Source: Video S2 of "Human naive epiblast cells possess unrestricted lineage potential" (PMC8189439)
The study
The authors culture human naive stem cells, the counterpart of pre-implantation epiblast, with different signalling inhibitors and ask which early embryonic lineages they can enter, including trophectoderm, the outer layer of the blastocyst.

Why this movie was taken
It follows a live reporter under one inhibitor combination. The cells are HNES1 (embryo-derived human naive line) with IRES-mKO2 knocked in after the GATA3 stop codon, so red fluorescence reports GATA3 expression; GATA3 is a transcription factor characteristic of trophectoderm. mKO2 is not fused to GATA3. Treatment is PD+A83: PD0325901 (MEK inhibitor) plus A83-01 (blocks Nodal signalling). This is a single fluorescence panel; Video S1 is the phase-contrast movie of the same cells. The printed clock runs from 0 to 72 h in 73 frames, about 1 h apart (the paper's video title says 60 h). Whether 0 h is exactly when inhibitors were added is not stated. Scale bar length is not given.

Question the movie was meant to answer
Does GATA3 reporter fluorescence change during culture in PD+A83, and if so when, and in which cells?

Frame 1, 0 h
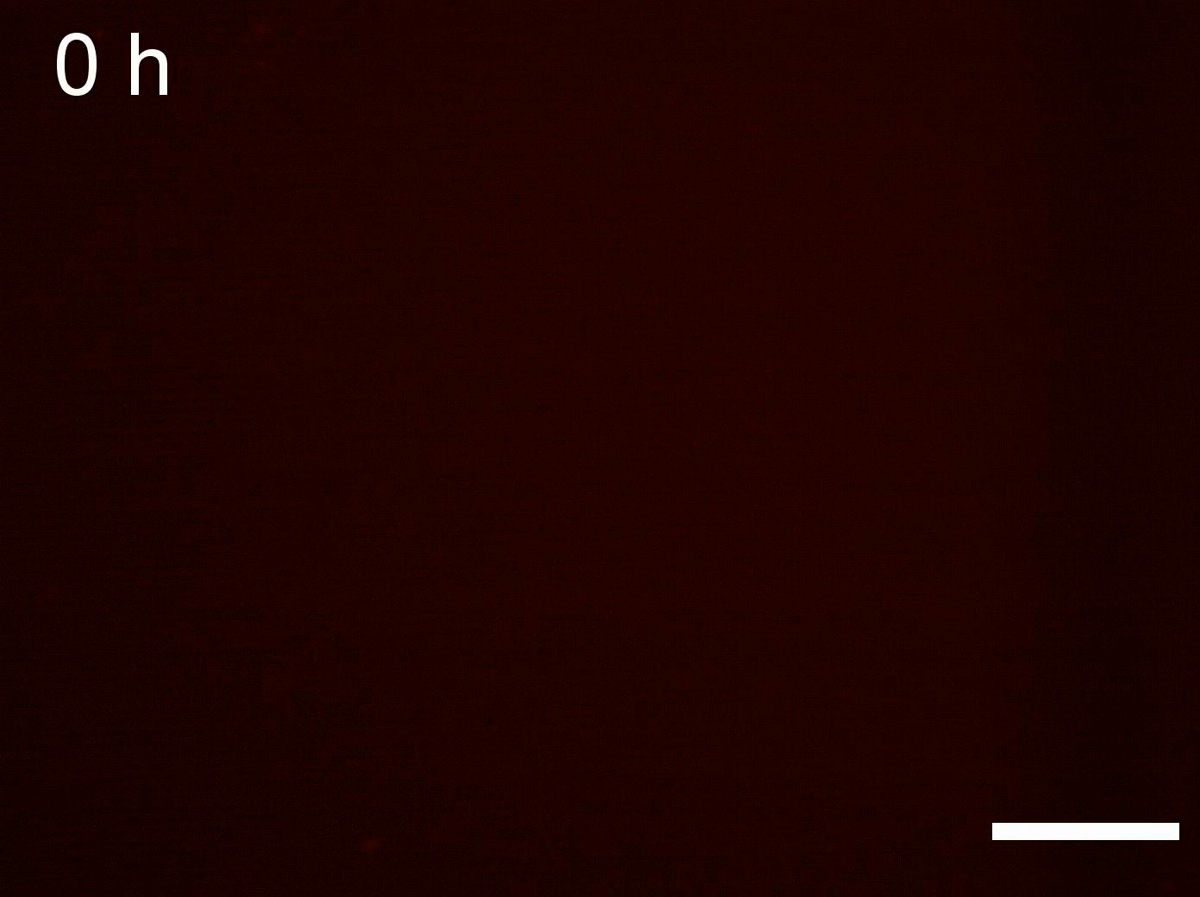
These human naive stem cells (HNES1) correspond to the pre-implantation epiblast, the blastocyst's pluripotent inner population. They are normally held there by a network of transcription factors such as OCT4, NANOG and KLF17, and Nodal/SMAD2 signalling helps support that network (PMC8410071). In the human embryo, GATA3 marks the alternative outer fate, trophectoderm. Here PD0325901 blocks MEK, and so ERK activation, while A83-01 blocks the receptors that carry Nodal signals. The usual maintenance medium, PXGL, already contains PD0325901 (PMC9845734). If these cells came from it, the MEK block is not new: what changes is the loss of Nodal signalling and of the medium's other supports. One of those, the tankyrase inhibitor XAV939, restrains YAP and GATA3 (PMC9845734).

Because mKO2 is translated from the GATA3 transcript through an IRES but is not fused to GATA3, it should fill the cell and report expression of the locus rather than where GATA3 protein sits. Its signal will lag transcription while the fluorophore is made and matures, and will probably outlast any later shutdown.

At 0 h the population shows no detectable GATA3 reporter expression, although the matching phase-contrast movie shows scattered single cells and groups of a few cells among thin, elongated cells, probably feeders. The few very faint specks near the margins could be rare weak expressers or autofluorescent dead cells, and low expression below detection remains possible.

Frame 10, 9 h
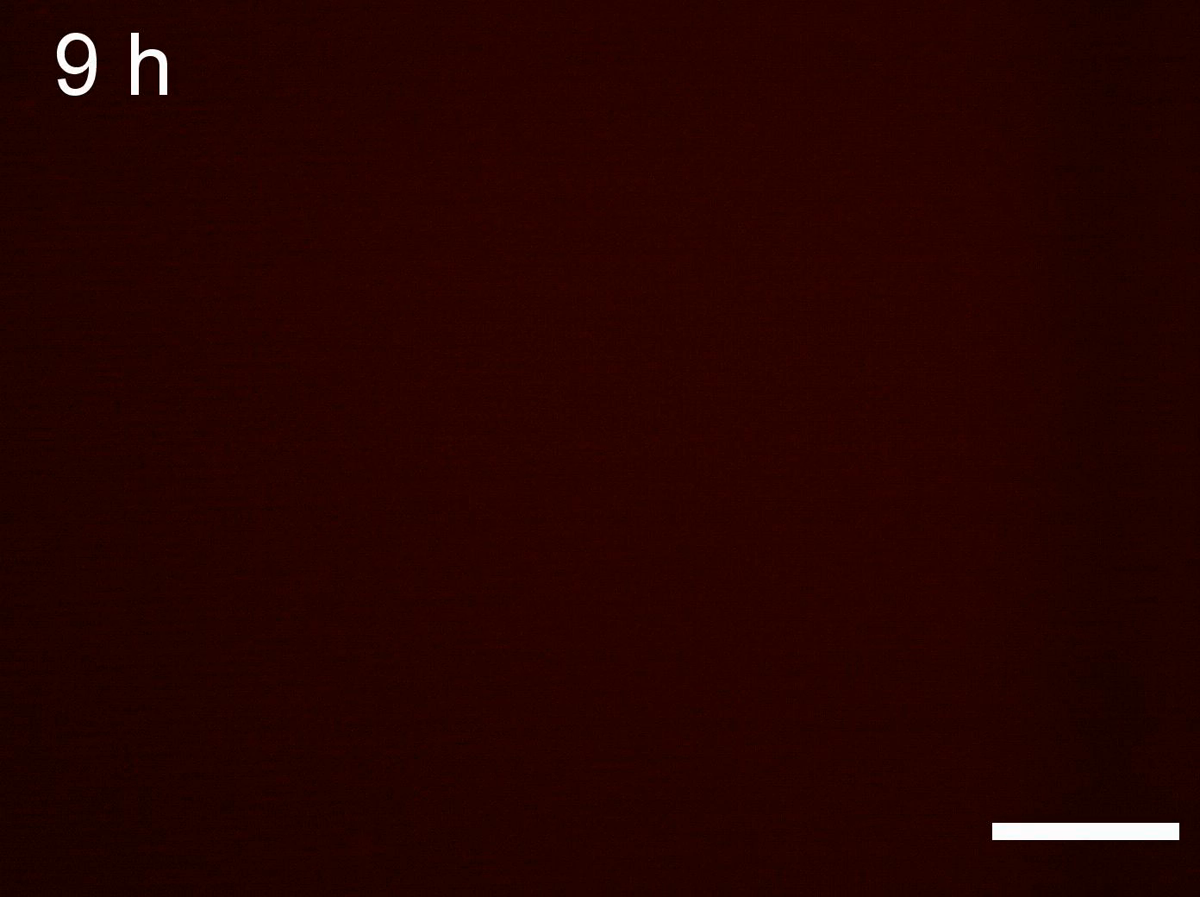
The cells still show no detectable GATA3 reporter expression at 9 h. The glow across the field has risen slightly, but it is smooth, has no cell or colony outlines and rises equally where no colony lies, so it is medium or camera background rather than mKO2.

In naive cells, HNES1 included, another inhibitor of the Nodal-type receptors lowers SMAD2 phosphorylation within about an hour (PMC8410071), and MEK was probably already blocked in the maintenance medium. If A83-01 was added near 0 h, the combined block has probably been in place for most of this interval without producing a visible reporter response. That argues against a fast, strong induction of GATA3 as an immediate consequence of pathway loss. Slower steps, such as weakening of the naive network or build-up of upstream activators such as nuclear YAP, may have to come first. The reporter's own lag could still hide transcription begun in the last few hours, and this channel cannot separate these possibilities.

The faint specks seen at 0 h are gone, which fits drifting debris or dead cells better than stable expressers, since mKO2 is long-lived.

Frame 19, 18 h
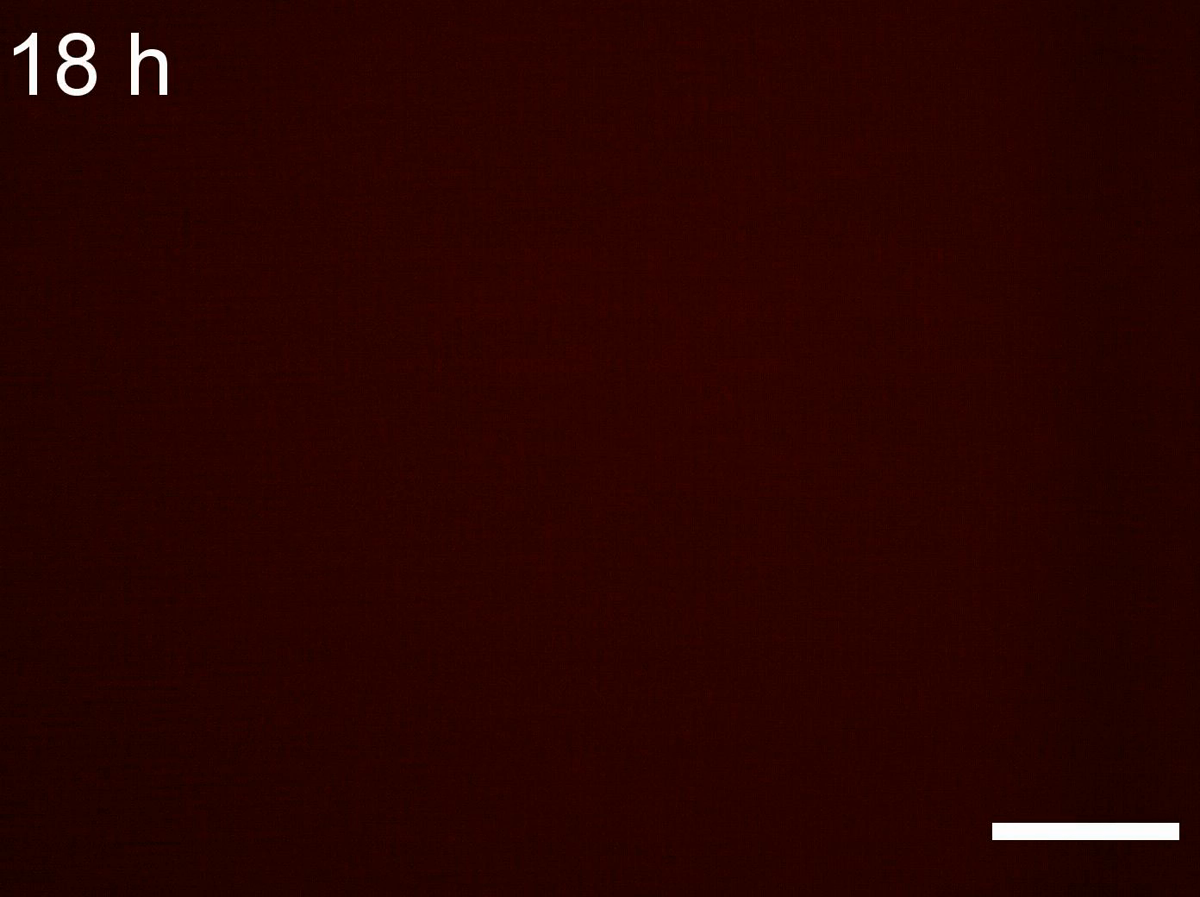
The naive cells still show no resolvable GATA3 reporter expression at 18 h. The centre of the field is marginally brighter than at 9 h, but this glow has no cell or colony outlines and is scarcely larger than the variation between frames, so it cannot be counted as induction. Out-of-focus light from very weak expressers is possible, and only later frames could show whether cells emerge there.

The continued silence narrows the timing. Orange-red proteins of this type generally mature within a few hours, so strong GATA3 transcription begun in the first several hours should probably be visible by now. Reporter lag therefore no longer easily explains the blank early frames, although it could still hide a recent or weak start. If the inhibitors went in near 0 h, any GATA3 response must be delayed, perhaps because the naive network or chromatin at the locus has to change first. The cells may equally be staying naive; this channel cannot yet tell.

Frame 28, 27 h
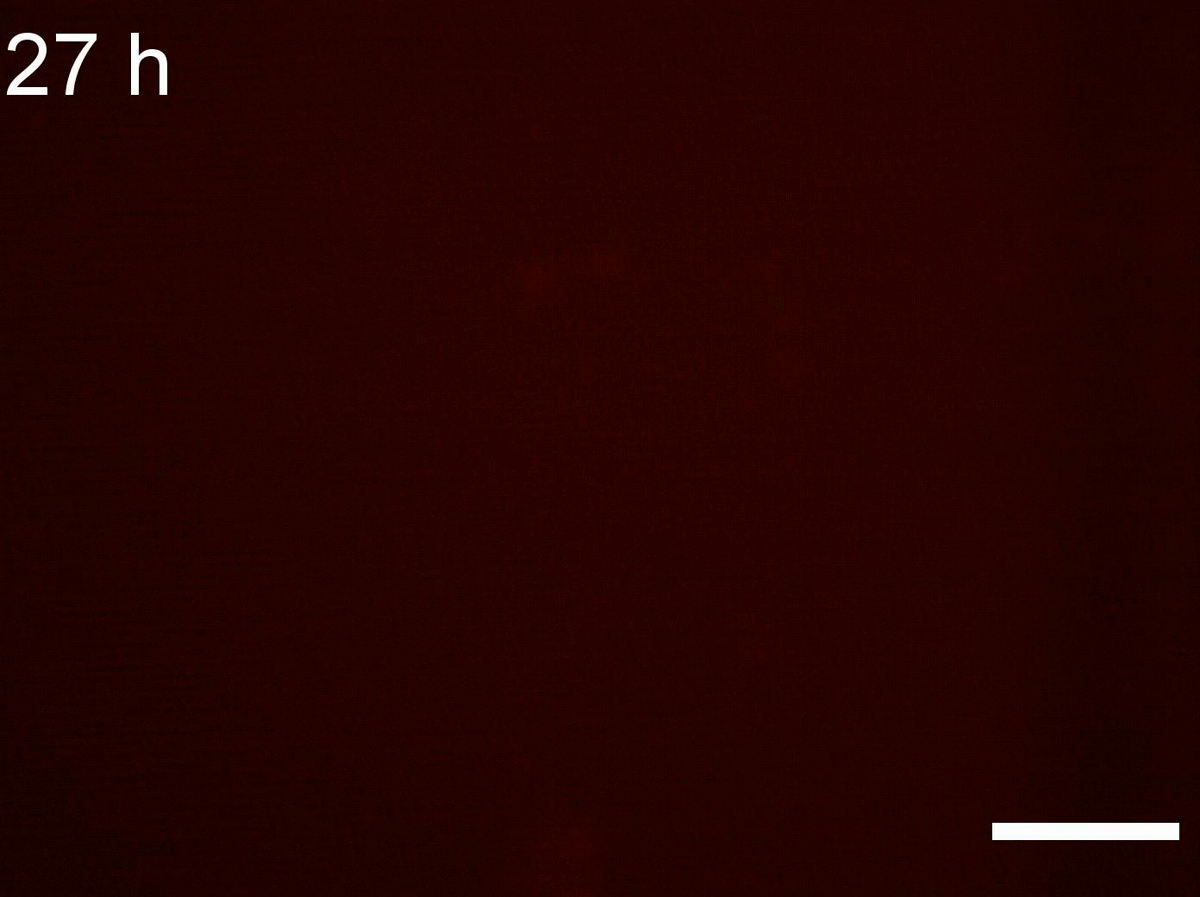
A few cells are probably starting to express GATA3. By 27 h, faint reporter patches stand out in the upper-middle of the culture, recurring in place from about 23–24 h while the diffuse glow does not rise, which fits accumulating mKO2 better than background flicker. They remain close to the detection limit.

The matching phase-contrast movie places these patches on single cells along the rim of one colony of some tens of cells, while its interior stays near background. A second large colony beside it shows no signal although it shares the same medium, so inhibitor exposure alone does not set the timing. Rim cells differ from inner ones in contacts, spreading and free edge, any of which could favour GATA3, for example through YAP. In human embryos GATA3 can begin in both polarised and unpolarised cells but is stronger in polarised ones (PMC8514238), so an early rim is suggestive rather than proof of an outer-cell rule.

Another patch at the lower border appears at about 22 h, just as protrusive cells shift into view there, so its appearance may date their arrival rather than their induction. Allowing for reporter lag, transcription in the rim cells probably began some hours before 23 h.

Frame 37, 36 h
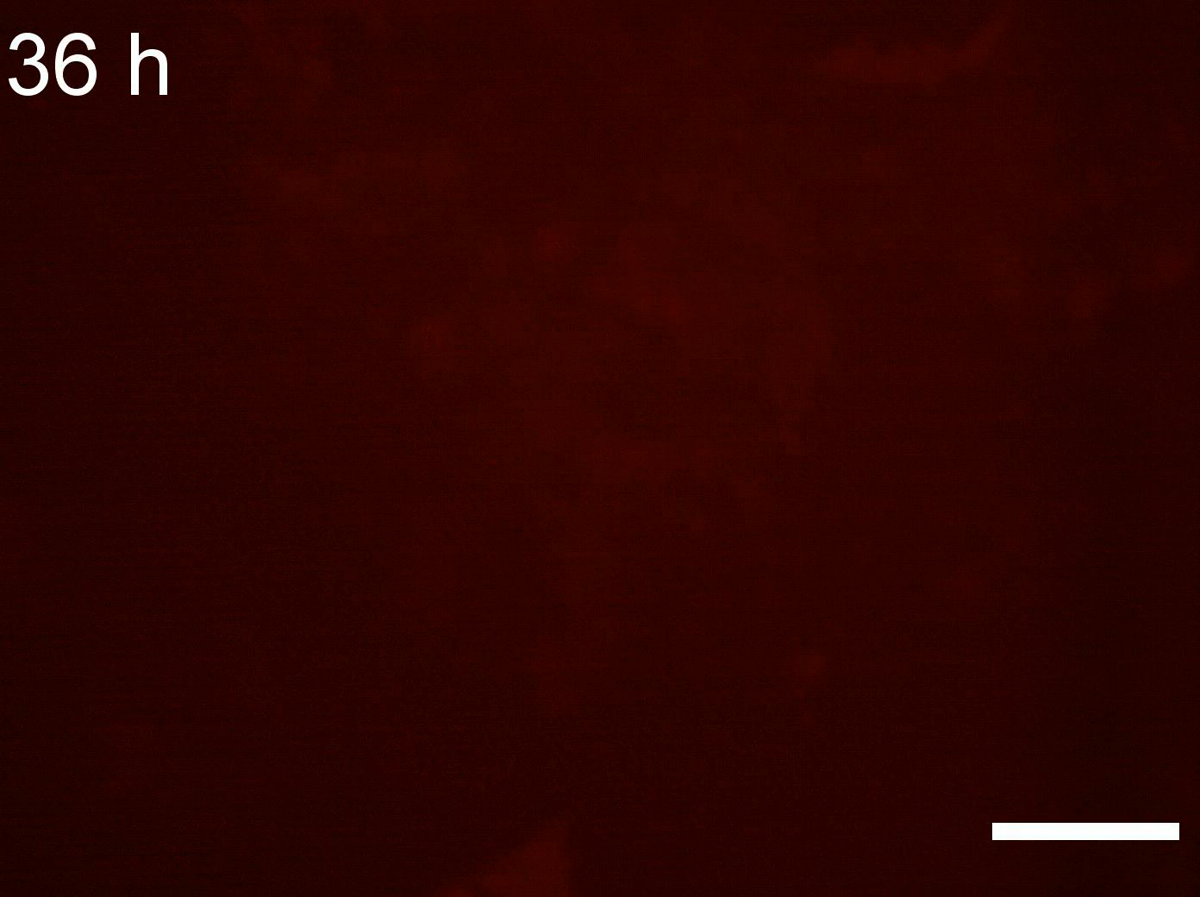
GATA3 expression is now spreading through the culture, so the weak patches at 27 h were real early expressers. The colony whose rim lit first gathers faint signal through its body from about 30 h, and groups near its upper neighbours emerge by 32–34 h. By 36 h, further patches lie between and beyond these. Signal is still low, and part of the diffuse glow may be out-of-focus expressers.

Whole colonies differ: the large colony on the other side of a cord of elongated cells remains near background at 36 h although it is as crowded and bathed in the same medium. Separate groups therefore switch on hours apart, which fits colonies or cells crossing a threshold at different times better than simultaneous release by the drugs. Reporter lag puts their GATA3 transcription somewhat earlier, probably after the naive network weakened.

The first colony is uneven, with arcs of signal around a dimmer middle. In phase contrast that middle is continuous cell sheet, not a cavity, so the arcs reflect unequal reporter levels and agree with the early lead of rim cells. The patch at the lower border is a sharp-edged wedge that phase contrast shows as a small, flat group with pointed edges, cut off by the field border. GATA3 alone does not establish that it is trophectoderm epithelium.

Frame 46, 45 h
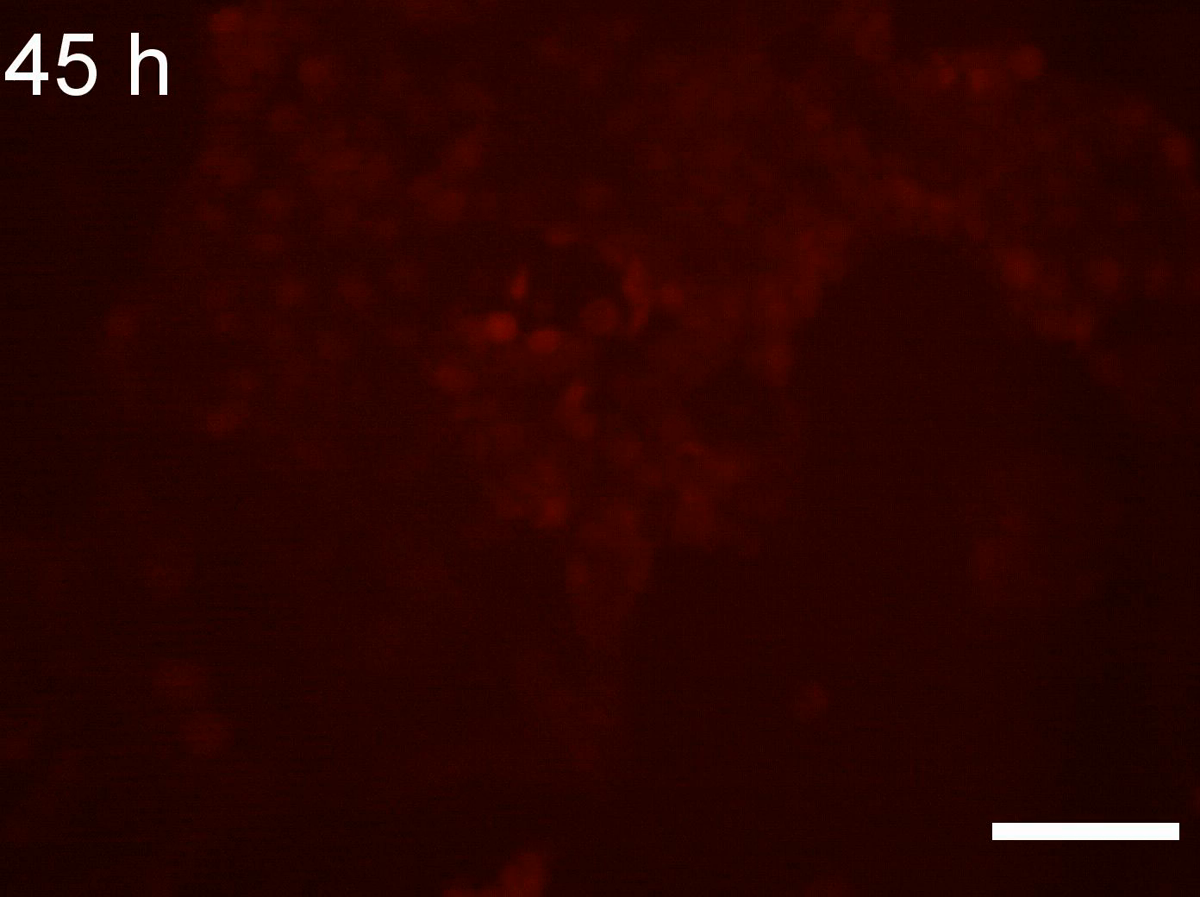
Many cells across the culture now express GATA3. Patches that were blurred at 36 h have become a broad population of individually visible reporter-positive cells, and the late colony is just beginning to rise above background. The largest step comes between 40 and 42 h, when mean signal above background grows by about three quarters. Phase-contrast sharpness shows no matching jump, so focus is not an obvious cause; from about 41 h cells in the sheet begin to round up, which concentrates mKO2 and may add to real accumulation.

Neighbouring cells still differ in brightness, consistent with each one having activated the locus at its own time or strength. The brightest curve around a small dark space at 44–45 h. In phase contrast this space opens from about 41 h as cells part and leave thin retraction strands, baring the surface beneath. It is therefore a tear in the sheet, probably pulled open by contraction, rather than a fluid-filled trophectoderm-like cyst.

The arched dark bay contains no colony cells, only thin, elongated reporter-negative cells, probably feeders, that carpet its floor. A small separate colony within it has begun to glow faintly.

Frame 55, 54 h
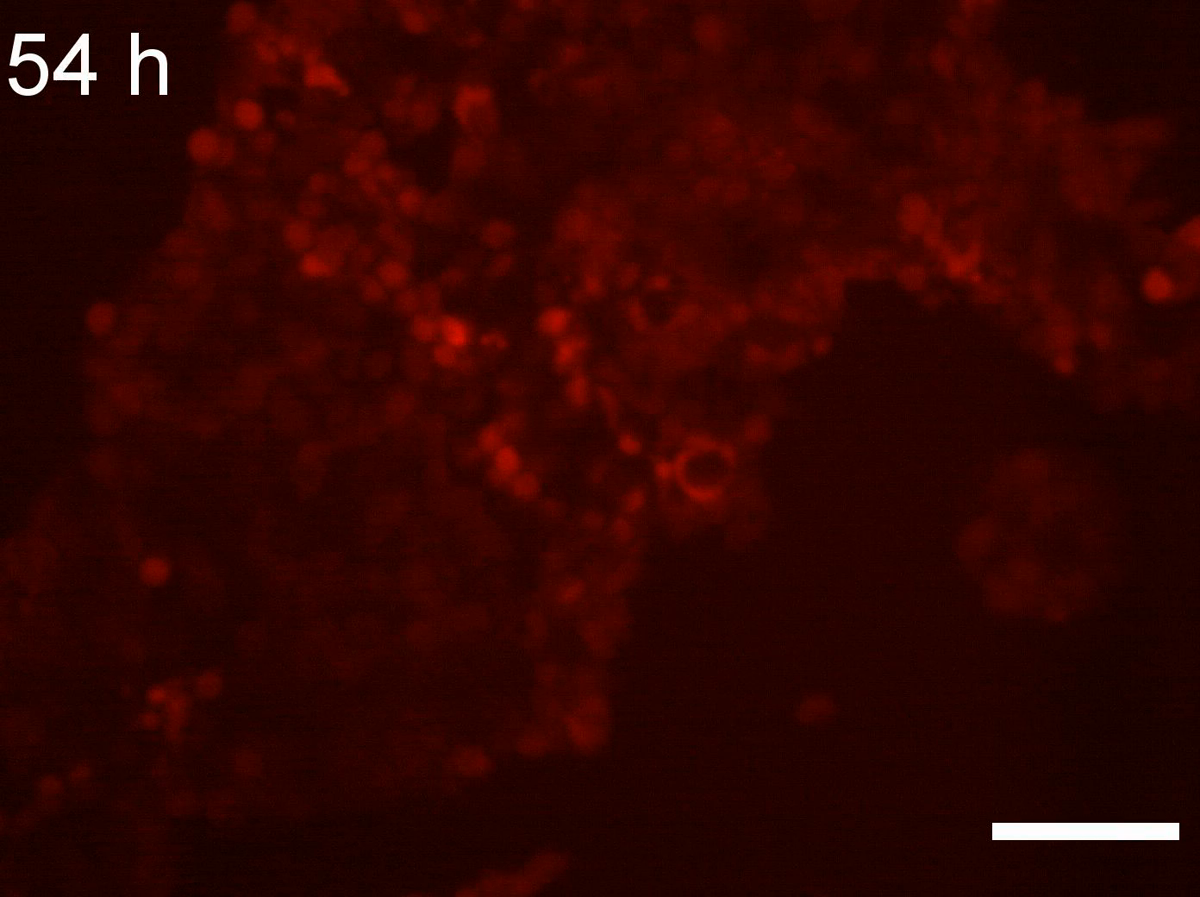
The cells are strengthening GATA3 expression and the slower ones are joining, so most of the visible sheet is now reporter-positive. The signal climbs steadily from about 48 h, which fits mKO2 accumulation, and the late colony on the lower left fills with dim cells. Phase contrast shows that those cells were there from the first day, so this is new expression rather than immigration. Bright cells lie inside the sheet as well as at its margins, so edge position alone does not determine strong expression.

A ring appears by 50 h, hardly larger than one rounded cell, and swells to about two cell diameters by 54 h as its dark centre widens by more than half. In phase contrast it is a smooth, round blister within a heavily vacuolated part of the sheet, so fluid is probably entering, either a small cyst between cells or one very large vacuole.

The larger central space behaves differently. It is a hole with an irregular edge that extends toward the bay while its original part loses its outline by 54 h, as loose rounded cells and fragments collect there. Cells are separating and shifting rather than enclosing a cavity.

The sheet's margin advances slightly at the head of the bay, over the flat reporter-negative cells there, and the separate rounded colony also expresses GATA3. Small bright fragments from about 52 h suggest some expressers are dying.

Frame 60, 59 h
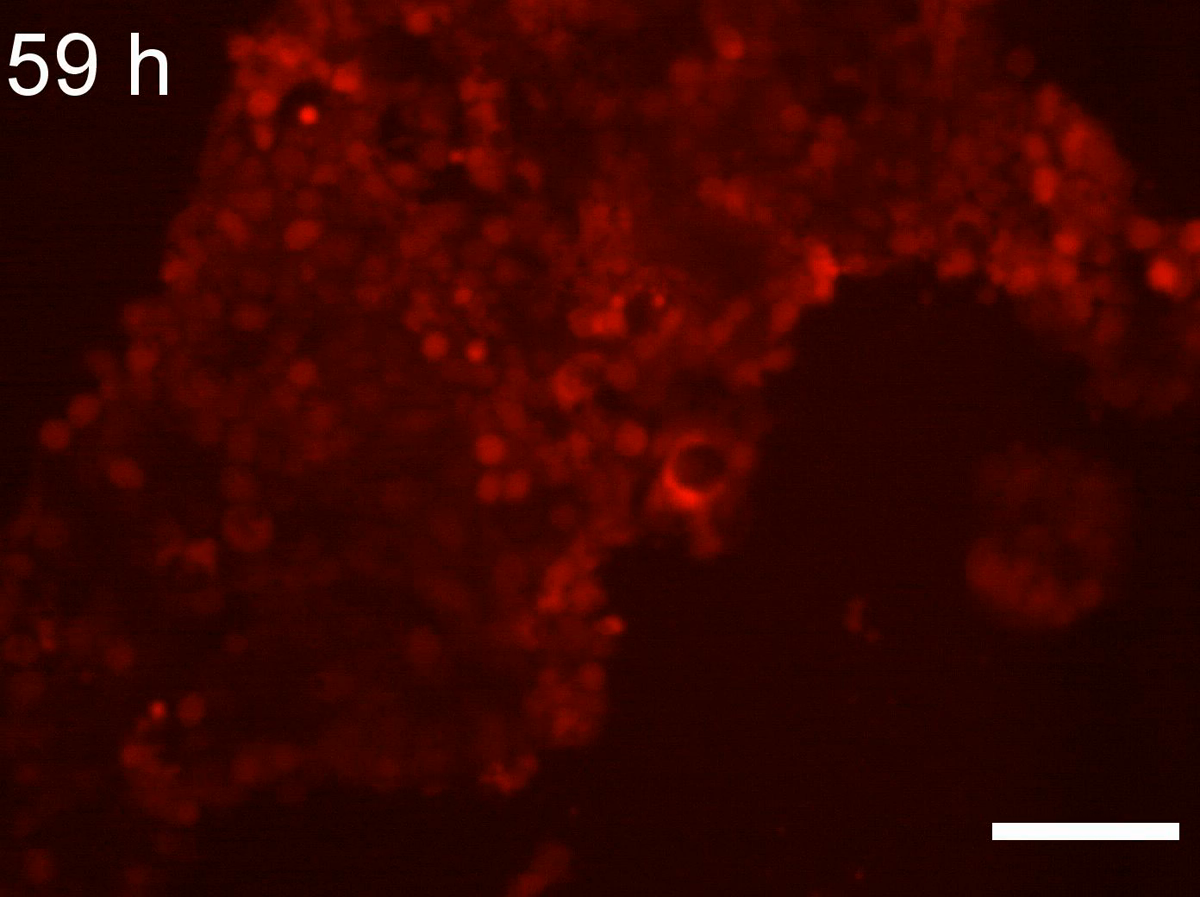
The cells are still accumulating GATA3 reporter. Signal above background rises by about 60% from 54 to 59 h in a typical part of the sheet, and nine-tenths of its area brightens, including formerly dim cells at the margins. GATA3 expression now characterises most of the visible population, though unevenly. The relative sharpness of the image does not increase, so focus does not explain the rise.

The ring has now lasted about nine hours, which argues against a transient gap. Its lower wall brightens and thickens from about 56 h while the dark centre widens by only a further tenth to a fifth, so its swelling has slowed. A small cyst or a vacuolated cell displacing its mKO2-filled cytoplasm both remain possible. A smaller dark spot between bright cells is not a space: phase contrast shows a rounded cell with little reporter there, so low expressers persist among high ones.

Near the upper-left edge, cells part and open a bare hole by 56–57 h, and a compact, intensely bright round body lies in it from 58 h, probably a dying or shed cell. Parts of the bay margin draw back slightly. The isolated cell in the bay moves toward the separate colony but breaks into a debris clump by 57–59 h, so it is dying and drifting rather than migrating. Increasing numbers of rounded cells sit on the sheet.

